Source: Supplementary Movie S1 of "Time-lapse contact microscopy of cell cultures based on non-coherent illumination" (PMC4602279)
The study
The authors place living human cells on thin glass directly over a bare image sensor, with no objective lens, and light them from above with an unfiltered white LED. They test what this lensless "contact imaging" can record of cell behaviour, and how a cell's shape and its distance from the sensor affect the pattern it casts.

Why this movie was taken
It films the period just after a suspension of RPE1 cells (human retinal pigmented epithelial line) was pipetted onto a 175 µm-thick fibronectin-coated glass piece lying on the pixel area of a CCD sensor. The cells are unlabelled; grey levels show transmitted light as bent, spread or focused by each cell, with no fluorescent marker. Single panel, 640 x 480 pixels. The paper gives 5.6 µm sensor pixels and a field of about 3.6 x 2.7 mm. Recorded at 30 frames per second and shown in real time; no clock or scale bar is visible in the frames supplied.

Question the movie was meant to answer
How do individual cells move and look after being pipetted over the coated glass, and do their movement or appearance change over time?

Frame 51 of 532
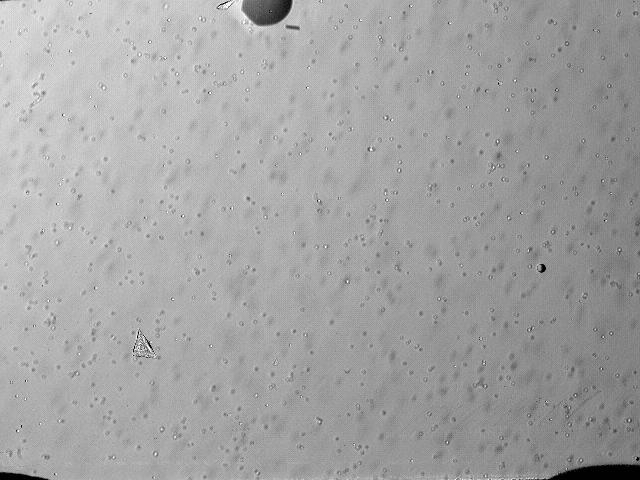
These RPE1 cells are epithelial cells that live attached to a matrix, but here they have just been pipetted in as a suspension. Without adhesions to pull against, such cells normally round up under cortical actomyosin tension. They are slightly denser than medium, so they should sink at several micrometres per second while leftover pipetting flow carries them sideways. On landing, integrins can bind the fibronectin coat, but spreading usually takes many minutes. This movie lasts about 18 seconds, so it mainly probes drift, settling and first contact.

Each rounded cell acts as a tiny lens, so its pattern depends on its height as well as its shape. At this moment the population seems to be spread through the depth of the liquid. Many cells cast compact spots or rings, some with bright centres, and are probably close to the glass; others cast broad, faint shadows, as expected from cells still higher up. Most are single, with some pairs and small clusters that may be incompletely separated cells or cells overlapping at different depths. None of the small, round cell patterns shows a clear spread outline, consistent with cells not yet spread. One frame cannot show which are moving or already attached.

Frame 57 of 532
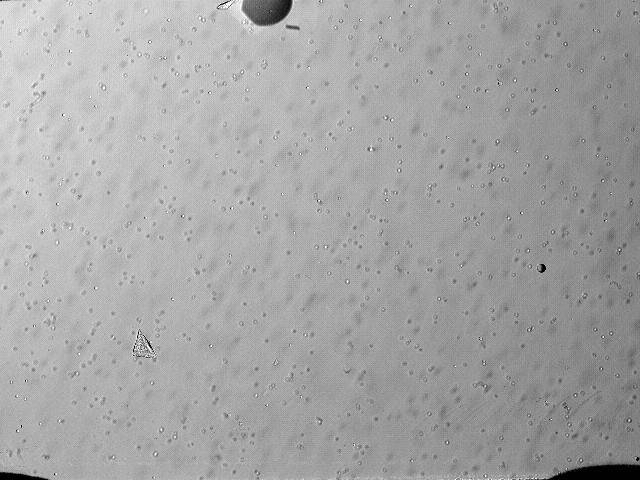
The suspension is splitting into cells at or very near the glass, which are nearly still, and cells higher up, which moving liquid carries sideways. Over this fifth of a second, most compact, bright-centred cells keep their places and neighbours. The suspended cells move in two nearly opposite directions. The sharper shadows sweep from the side with the small dark sphere toward the side with the triangular fragment, at close to 1 mm/s; the broadest, faintest ones drift back the other way at roughly 0.35 mm/s. Settling would cover only a micrometre or two in this time.

If breadth tracks height, a stream nearer the glass is overlain by a return stream, so the liquid is probably recirculating rather than simply coasting after pipetting. The shadows' shared diagonal stretch lies along neither stream, so it probably comes from the illumination and does not report motion. Liquid is nearly stationary at a solid surface, which would account for the still cells. They may have landed, but so short a time cannot prove integrin attachment, and none visibly spreads.

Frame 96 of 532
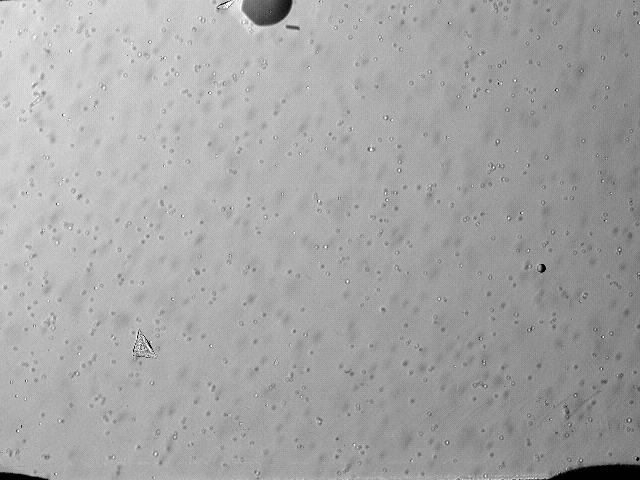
Cells are beginning to be caught on the glass as others roll along it beneath the two streams. Over these 1.3 seconds broad shadows are repeatedly replaced by others, so the flow has not died away, while most bright-centred cells, including several pairs and small clusters, hold position.

The split into two groups now looks too simple. Compact, greyer cells without bright centres creep down-flow at roughly 10–60 µm/s, far slower than the suspended cells, as expected for cells rolling on or skimming just above the glass. Two of them, one beside the triangular fragment and one farther up-field, creep at about 20 µm/s and are stationary by the end. In the middle of the field another cell does the reverse, starting nearly still and gaining speed to about 10–15 µm/s.

The newly stopped cells stay compact and round. Their stopping fits capture by a few early integrin–fibronectin bonds, but friction or nonspecific sticking could do the same, and no cell spreads.

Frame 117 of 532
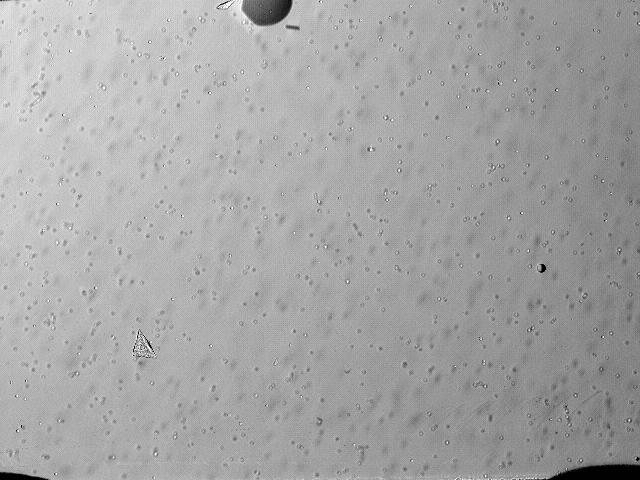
Three kinds of cell behaviour now coexist: cells carried in the streams, cells rolling close to the glass, and cells held on it. Broad shadows keep crossing the area around the small dark sphere with no clear slowing. Beneath them, compact grey cells creep in the direction of the faster stream, many at 20–60 µm/s, roughly one for every ten that stay still. A cluster beside the scratch-like line looks smeared and then distinct again as shadows cross it, so that change probably reflects cells passing overhead.

The rollers act as a built-in comparison. At 20 µm/s a loose cell would move 14 µm, about its own diameter, in these 0.7 seconds, yet a short chain of cells and several pairs near the sphere do not shift. Something other than still liquid must therefore hold them, whether friction, nonspecific sticking or early integrin bonds. I see no clear new arrest in this short interval, and the held cells keep small, round patterns without visible spreading.

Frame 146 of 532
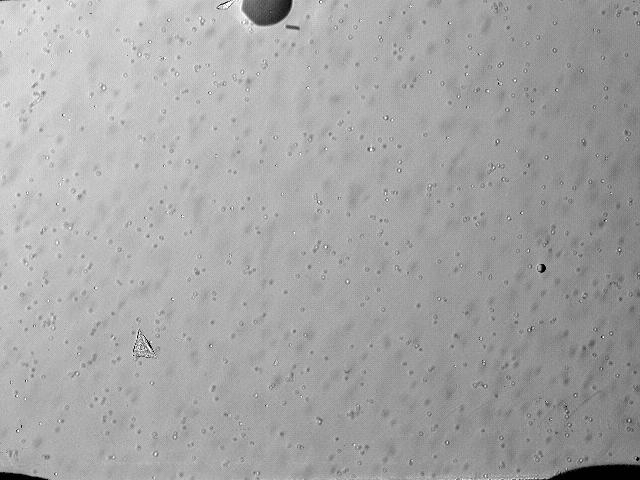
The two streams continue, while the glass slowly gains cells. The shadows thin out near the small dark sphere and then return, probably as an unevenly mixed suspension passes overhead. The sharper, darker ones travel at close to 1 mm/s, more than a hundred times faster than sinking.

Near the glass, a compact cell up-field of the triangular fragment that had been rolling at about 10–20 µm/s comes to rest early in this second and stays there. Its stop is a true loss of motion, since other grey cells keep creeping at 20–30 µm/s. The cell next to the sphere, the bright pair below it and the short chain keep their places throughout, when rolling at that speed would have carried them well over a cell diameter. They are probably held on the glass, although weak integrin binding and nonspecific sticking remain indistinguishable. Held and newly stopped cells alike stay small and round, as expected so soon after contact.

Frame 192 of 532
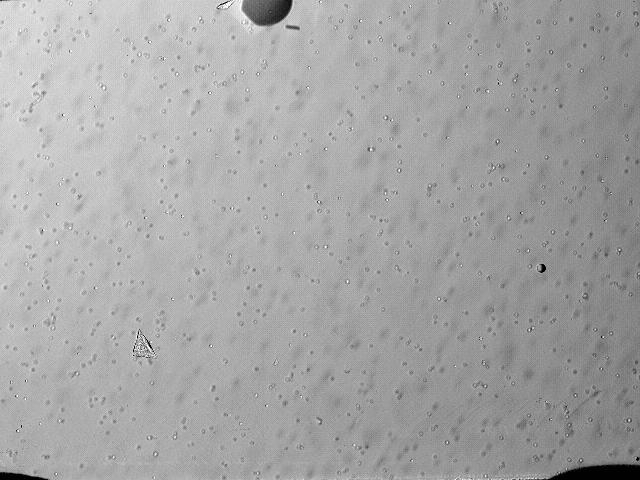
Rolling cells are being caught, and at least one held cell has come loose. In the middle of the field a compact cell that rolls steadily at 20–30 µm/s stops within a few tenths of a second and then stays put; another, just beyond the small dark sphere, slows from about 15 µm/s to rest at nearly the same time. An abrupt stop after steady rolling looks more like capture than fading flow, because the suspended cells overhead keep moving at close to 1 mm/s. Near the large dark disc, a cell that had been still starts to roll at nearly 20 µm/s, so early holding can be reversible.

Over these 1.5 seconds the shadows below the sphere become sparser, probably as a dense patch of suspension moves on rather than as mass landing.

Stop-and-go motion fits a few short-lived bonds. In flow chambers, fibronectin-coated beads on integrin αvβ3 show transient stops, rolling and firm adhesion (PMC11894259). Here the bonds themselves are unseen, and the cells stay round.

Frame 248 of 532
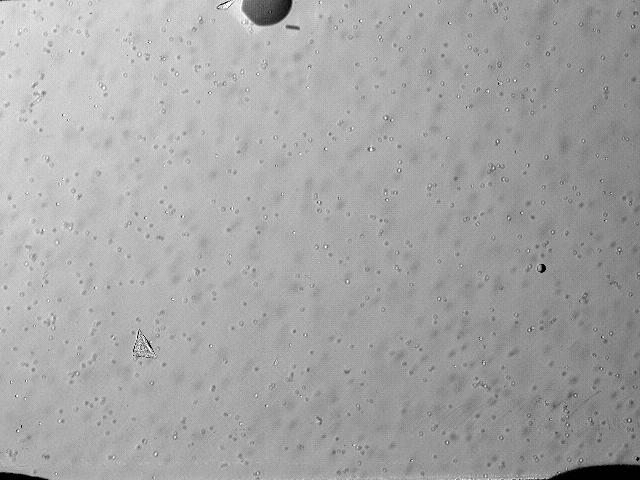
The glass captures several more cells in these 1.9 seconds. At least three compact cells rolling at about 10–20 µm/s come to rest, one toward the far edge up-field of the small dark sphere and two below the triangular fragment. They do not stop together, so each arrest seems to be a local event at that cell's contact rather than a fall in the flow.

One roller midway between the fragment and the middle of the field shows how tentative this can be: it stays nearly still for over a second, then creeps off again at above 10 µm/s. That pause fits a tether that failed, though an uneven spot on the coat is possible.

Above them, another dense patch crosses the area beside and below the sphere and then thins, and the suspended cells keep their speed. The bright pair, the sphere's close neighbour and the short chain stay put while other cells roll. Neither they nor the newly stopped cells spread.

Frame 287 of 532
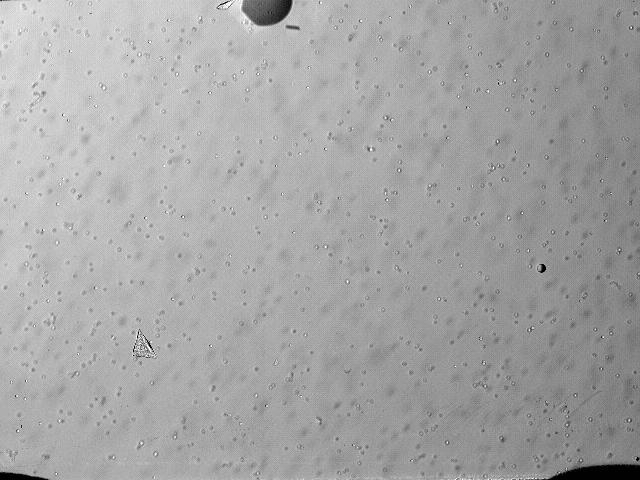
One cell shows the path from skimming near the glass to arrest. On the far side of the triangular fragment from the sphere, a compact cell had slowed from about 50 µm/s near the start to about 20 µm/s; in this interval it stops and holds. The long decline fits a cell sinking into slower liquid, the last slow stretch fits rolling on the glass, and the sudden stop fits capture. Its height is not measured, so this sequence is an inference from speed.

Overhead, the shadows around the bright pair thin out and partly return without a fall in stream speed. At several micrometres per second, cells should have sunk only some tens of micrometres since the first note, so most of a liquid layer hundreds of micrometres deep would remain aloft, as the plentiful shadows suggest.

The bright pair and the sphere's close neighbour have kept their places since the first note, nearly eight seconds. With rollers passing beside held cells, some form of sticking is likely, but integrin binding is not shown.

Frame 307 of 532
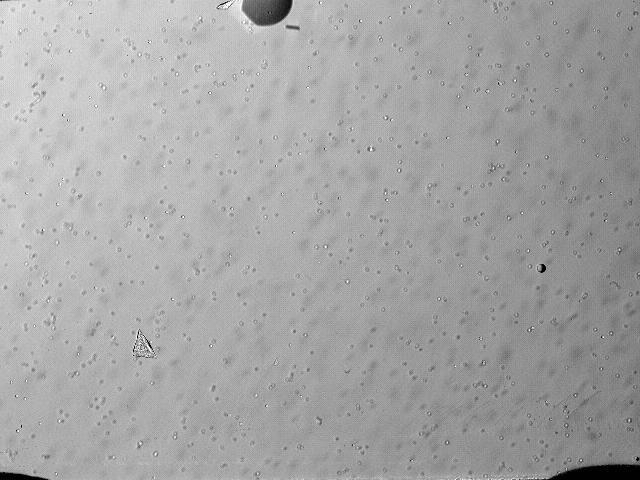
The liquid is still sweeping suspended cells over a held layer. In the middle of the field, a close bright pair, two cells lined up beside it and a small cluster below keep their spacing for these 0.7 seconds, while broad shadows change around them within a tenth of a second or so. Near the triangular fragment a compact cell rolling at about 25–30 µm/s slows almost to rest by the end, too late to tell whether it stays.

The stationary cells differ steadily from one another: some cast bright points, others dark spots or wider rings. The rollers and the cells seen to stop were dark and compact, and those that stopped have not turned bright. The bright-centred cells were already in place when the record became clear, so they may have been in contact longer. The authors suggest that dark and bright patterns reflect progress in adhesion. Here that remains a correlation; size, roundness or internal refractive index could also contribute, and the smallest points could be fragments. None visibly spreads.

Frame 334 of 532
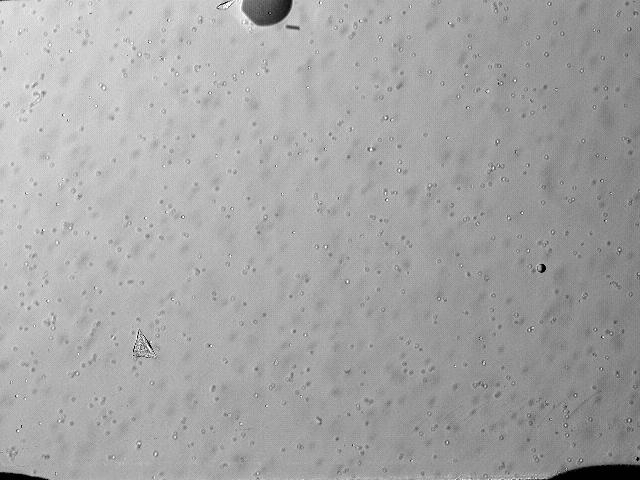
The held layer gains cells while the streams continue. Up-field in the middle of the field, a compact cell that had slowed from about 40 µm/s to 10–20 µm/s over the preceding seconds comes to rest in this 0.9 s, and the cell near the triangular fragment that slowed in the last interval has stayed where it stopped. Both are dark, round and unspread.

The close bright pair in the middle of the field, the two cells lined up beside it and the cluster below keep their spacing. Faint shadows around them are replaced from moment to moment, and compact grey cells reappear just above the small dark sphere, again probably slow cells passing close to the glass.

A trickle of arrests is what settling predicts. At several micrometres per second, only cells in the lowest few micrometres of liquid could reach the glass in this time: a few arrivals across the whole field if a few hundred cells fill a depth of hundreds of micrometres. How each cell is then held, by integrins or otherwise, is not visible.

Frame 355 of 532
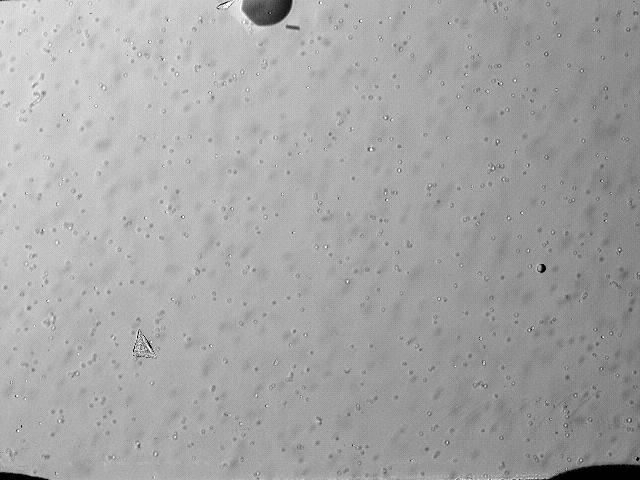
Another rolling cell is caught under steady flow. A compact cell up-field in the middle of the field, which had slowed from about 55 to just under 20 µm/s, stops about two-thirds of the way through these 0.7 seconds. The slow plateau before its stop recurs among the arresting cells: several settle to roughly 15–25 µm/s and then halt abruptly. That suggests rolling in contact with the glass followed by capture, rather than a smooth fade to rest.

Faint shadows around the middle-field cells are replaced every tenth of a second or so. A few darker, compact cells crowd the small cluster and are gone again by the end, probably passing by. The close bright pair, the two cells lined up beside it and the cluster hold their spacing.

In single-cell force measurements, fibroblasts show specific integrin binding to fibronectin after contacts of only about a tenth of a second, and adhesion grows over 5–120 s (PMC5290147). Capture within this movie is therefore fast enough for integrins, without being proof of them.

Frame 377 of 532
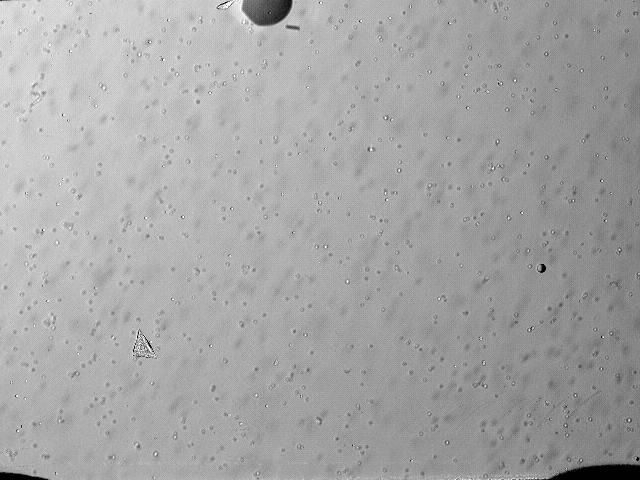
The cell caught in the last interval stays put, and another compact cell in the middle of the field slows from about 20 µm/s almost to rest. Over these 0.7 seconds a darker patch of suspension crosses the area below the small dark sphere and thins unevenly. The bright pair there looks darkened and smeared as shadows pass, then becomes distinct again in the same place, so its cells were overlaid by traffic rather than moved.

The rollers indicate how hard the flow pushes. A cell about 15 µm across rolling freely at about 20 µm/s implies a near-glass shear of very roughly 5 per second, so a held cell of that size would feel several piconewtons. Calculations for a 10 µm sphere give about 7–8 pN at 11 per second (PMC4968475). That exceeds a cell's weight in medium, roughly a piconewton, so resting alone is a less likely hold. In other systems single integrin–fibronectin bonds bear tens of piconewtons, so very few could suffice. The cells remain round without spreading.

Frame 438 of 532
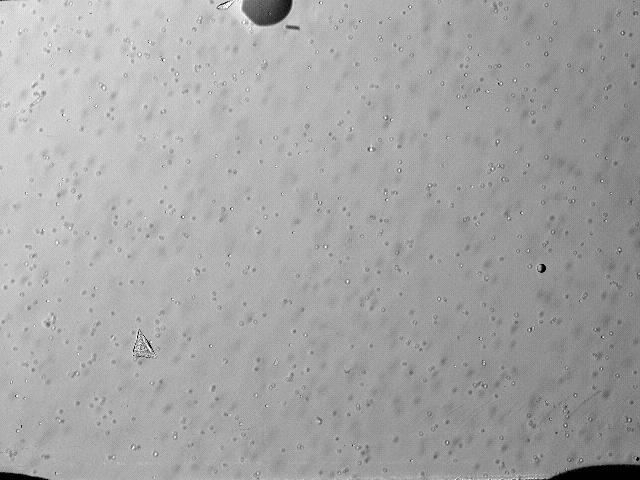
The flow keeps its strength and the glass keeps catching cells. Over these 2 seconds the suspended cells still travel at about 1 mm/s, with the broad return stream above them, while the patch below the small dark sphere thins only slightly. Leftover pipetting momentum in a layer a millimetre or so deep should fade within a second or so, so something is probably still driving the liquid, such as continued inflow, warmth from the sensor or evaporation.

Three rollers come to rest, all on the triangular fragment's side of the field, after creeping at about 15–20 µm/s. One of them is the cell that had earlier paused and moved off again; this time it stays. The middle-field cell that was slowing in the last interval has now held for about two seconds.

Because the flow has not eased, these stops and the continued stillness of the bright pair, the sphere's close neighbour and the short chain cannot be put down to weaker drag. They favour sticking, perhaps by first integrin–fibronectin bonds. Patterns stay round without spreading.

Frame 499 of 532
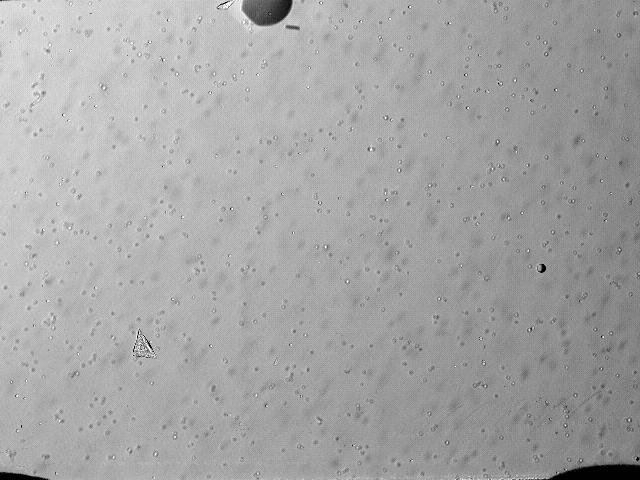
Capture and release both continue under undiminished flow. Near the edge beyond the small dark sphere, a compact cell rolling at 20–30 µm/s comes to rest about midway through these 2 seconds and holds. On the opposite side, below the triangular fragment, a cell that had been still for over ten seconds begins to roll at about 20 µm/s. Holding still for that long therefore does not guarantee firm adhesion; its bonds may have been few, or it may only have been lodged.

Between the large dark disc and the fragment, an arc of bright-centred cells and the close bright pair in the middle of the field keep their spacing. Compact grey cells among them change neighbours, and several small groups form and disperse within a second. Their outlines are almost as sharp as those of held cells, so a compact pattern means near the glass but not necessarily landed; only persistence separates the two.

The stationary cells remain round. About 15 seconds of observation has revealed no spreading, which fits integrin contacts too new, or too few, to drive actin-based flattening.

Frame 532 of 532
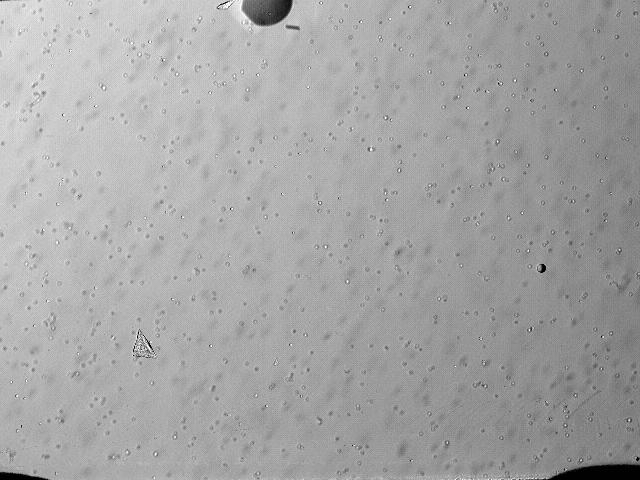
The suspension ends the movie still flowing strongly. One dark group, probably several cells together, can be followed from up-field of the small dark sphere to the middle of the field, covering about 1.2 mm in 1.1 seconds. Its speed, about 1 mm/s, is that of the faster stream from the start, while broad shadows still drift the opposite way at about 0.4 mm/s, so the circulation has not run down.

Below it, the close bright pair, the two cells lined up beside it and the cluster keep their places, while other compact cells still roll at about 20 µm/s. If the near-glass shear inferred from those rollers continued upward, liquid moving at 1 mm/s would lie about 200 µm above the glass, with the return stream probably higher still.

Drag of several piconewtons on the held cells favours some sticking, perhaps early integrin–fibronectin bonds, over resting alone. The cells remain round: over 18 seconds the visible changes are transport, rolling and capture, with no visible spreading.

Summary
RPE1 cells normally live attached to a matrix. In suspension such cells usually round up, move with the liquid and sink slowly until integrins can bind fibronectin. By the first frame examined (1.7 s), many compact, bright-centred cells were at or near the glass, while broad, faint shadows marked cells probably higher up. The suspended cells moved in two nearly opposite streams: sharper shadows at about 1 mm/s from the small dark sphere's side toward the triangular fragment's side, and the broadest ones back at roughly 0.3–0.4 mm/s. The faster stream did not slow in 16 s, so the liquid was probably recirculating under a sustained drive rather than coasting after pipetting. Between the streams and the held cells, compact grey cells rolled or skimmed along the glass, many at 10–60 µm/s. At least fifteen of them could be followed to a stop that lasted, scattered through the movie; several slowed to 15–25 µm/s and then halted abruptly. One paused for over a second, moved on and stopped again, and at least two held cells began to roll. Most held cells never moved, and none visibly spread, which is unsurprising because the first fast phase of spreading takes 5–20 minutes in other cells (PMC6310885).

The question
The movie answers this largely. Movement falls into drifting, rolling and held states, and some cells change state, as frames 146–192 (two arrests, one release), 248–287, 334–355 and 377–438 (three arrests) show. About ten compact patterns are still for every one rolling, and the count of still ones rises by about 5% between the first and last few seconds while the faster rollers become fewer. Appearance differs with probable height, from broad shadows to compact spots, and between cells at the glass, from dark spots to rings and bright points. Most held cells keep their pattern from frame 51 to 532. Cells that stop are dark and mostly stay so, so a dark-to-bright change linked to adhesion is not clearly seen here. The shadows' shared stretch is constant and lies along neither stream, so it does not report speed. The movie does not show cell height directly, adhesion strength or the start of spreading.

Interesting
Rolling cells stopped abruptly while the flow above stayed constant, and some held cells let go. Capture by a few early integrin–fibronectin bonds would explain this, but so would nonspecific sticking or unevenness of the coat. Confidence in the stops is high, in the cause low. Controlled flow over fibronectin, passivated and poly-lysine glass, with an integrin-blocking antibody, would separate these.

The liquid circulated steadily in two opposed streams. Continued inflow, warmth from the sensor or evaporation could drive it. Confidence in the two streams is high, in their layering moderate, and in the drive low. A side view, a covered chamber and a sensor switched on only for brief exposures would test this.

Many cells were already at the glass by 1.7 s, and these include the bright-centred ones, whereas new arrivals were dark. Filming may have started late, and brightness may grow with time in contact, as the authors suggest; size, viability or fragments could also set the pattern. Confidence is low. Filming from before pipetting, and following each cell's pattern for minutes alongside an adhesion marker and a viability stain, would help.

